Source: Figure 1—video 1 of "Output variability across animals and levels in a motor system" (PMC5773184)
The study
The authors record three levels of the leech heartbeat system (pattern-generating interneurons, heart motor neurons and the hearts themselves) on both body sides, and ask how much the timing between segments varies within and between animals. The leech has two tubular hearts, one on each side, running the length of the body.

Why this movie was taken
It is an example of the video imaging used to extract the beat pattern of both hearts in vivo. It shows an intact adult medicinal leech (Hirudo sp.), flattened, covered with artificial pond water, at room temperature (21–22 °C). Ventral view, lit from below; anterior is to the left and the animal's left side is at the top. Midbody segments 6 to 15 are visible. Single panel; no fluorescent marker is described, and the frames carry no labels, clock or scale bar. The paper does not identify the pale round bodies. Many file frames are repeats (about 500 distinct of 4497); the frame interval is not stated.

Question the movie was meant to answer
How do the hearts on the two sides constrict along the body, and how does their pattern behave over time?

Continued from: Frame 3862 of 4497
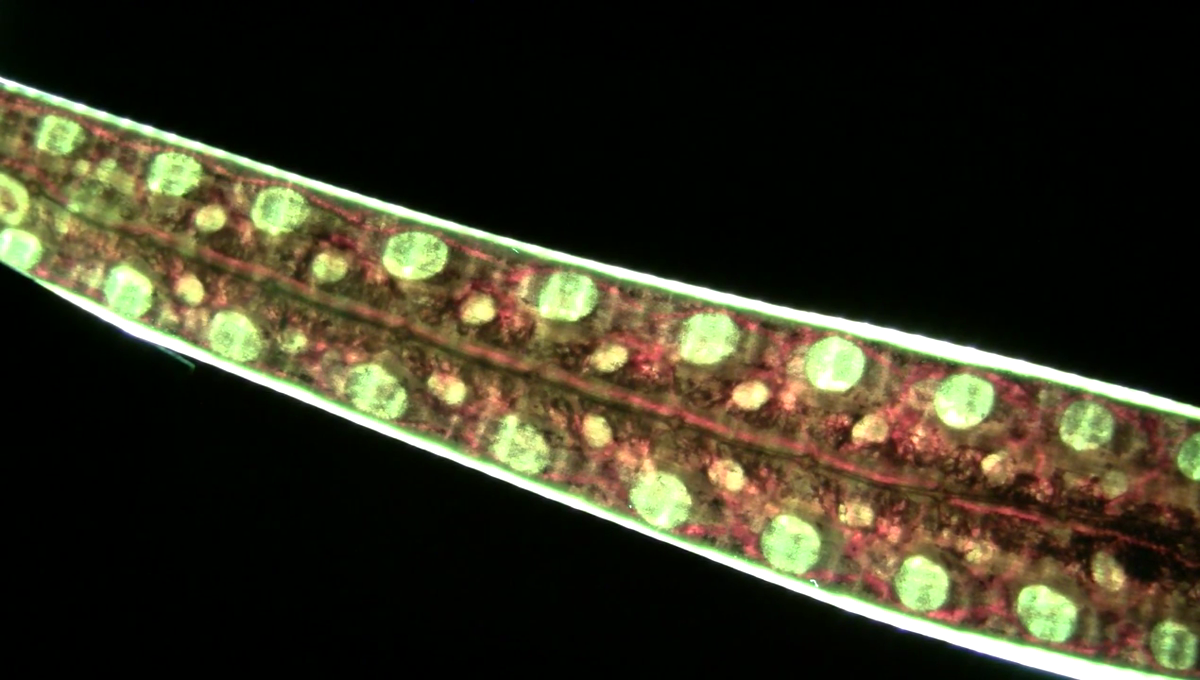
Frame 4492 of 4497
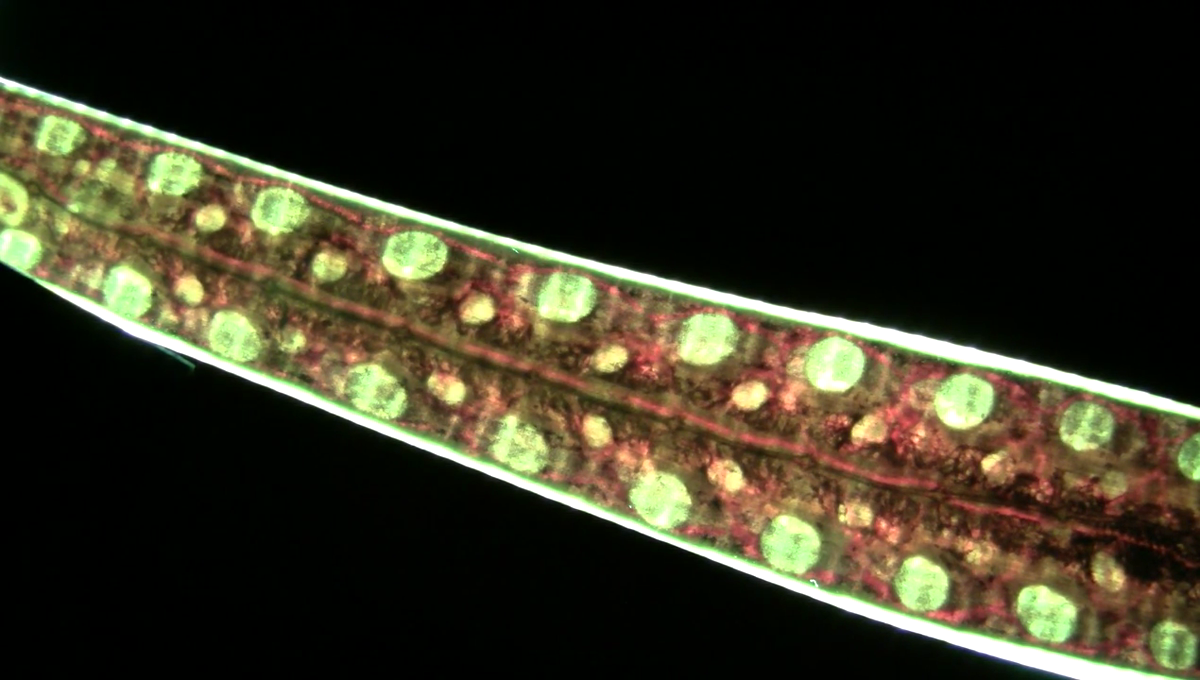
The leech ends the recording with the same division of labour between its hearts. The left heart still constricts from rear to front. Its rear and mid-body swell as the right fades, blood reaches the front segments as a column, and then mid-body thins while a strand survives farther forward, as in the current frame. The right mid-body heart fills only while the left is narrow, then empties almost at once along its length. The left motor neurons have probably just burst in sequence, and the right muscle has yet to relax.

About four beats after the previous frame, the system is back in nearly the same phase. The left heart has now been peristaltic for 25 consecutive beats, with one exchange in about 29 overall, which fits known switching. Within this animal the pattern is steady: the left front trails its rear by about a third of a cycle, varying from beat to beat by only about three hundredths of a cycle, and the beat lasts about 155 file frames, give or take four. It slows slightly, from about 150 frames at the start to nearly 160 at the end.

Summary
The leech drives its blood with two lateral hearts, one on each side. From other work, interneurons inhibit segmental heart motor neurons in turn, and the motor neuron bursts entrain the heart muscle. For the first four beats (to about frame 600) the right heart is peristaltic: it fills and empties from rear to front. The left is nearly synchronous, its front slightly ahead. Between about frames 580 and 720 the left changes to rear-to-front emptying, while the right loses its lag more gradually, from about frame 340 to 1000. The left then stays peristaltic for 25 consecutive beats, to the end. Beats recur every 155 ± 4 file frames, 29 in all, slowing slightly from about 150 to nearly 160; seconds are unknown.

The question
The movie answers most of this for one animal. On the peristaltic side the front trails the rear by about a third of a cycle over roughly six segments; on the synchronous side it differs by less than a tenth, front slightly ahead or level. Once the roles had settled, that lag varied by only about 0.03 cycle between beats. The hearts do not simply alternate: after the exchange the left empties about 0.15 cycle after the right at the rear, about 0.45 at mid-body and 0.55–0.65 at the front. Thus they are close to in phase at the rear and near antiphase from mid-body forward, as reported for paired heart motor neurons (PMC3403603). Before the exchange the pattern is the mirror image. Lags smaller than about a twentieth of a cycle are near the limit of the frame spacing, neural activity is inferred, and one animal cannot show variation between animals.

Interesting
1. Front pulses follow the mode. After the exchange the left front pulse grows about 1.8-fold and the right front pulse shrinks to about 0.6 of its earlier size, while rear pulses change little; the left lateral bodies are also pushed farther medially. Peristalsis may deliver more blood to the front; the peristaltic heart is known to develop the higher pressure (PMC3278399). I am confident of the change, moderately so of its cause. Test: measure diameter and pressure across many swaps while recording the switch interneurons.

2. Patches medial to the left lateral bodies lose blood abruptly as the left heart starts to fill, and regain it while the heart empties and sometimes after it has narrowed. They may drain into the relaxing heart, and their refilling may come partly from elsewhere. I am moderately confident; tissue movement could contribute. Test: track injected fluorescent beads in these branches.

3. Short blood-poor stretches creep along the midline vessel. From one mid-body point, pairs depart toward head and tail around frames 700 and 2800, each taking about nine beats to cross nearly one segment; the pattern repeats after about 2,100 frames, or fourteen beats. They explain the midline fading near frames 700–900 and 3000. Because the second departure has no mode change, they are probably unrelated to the swap. They might be slow constrictions of the vessel or of muscle around the nerve cord, though pale material sliding over or inside the vessel would look similar. I am confident of the movement, not of its cause. Test: film the vessel at higher magnification while recording pressure in it.

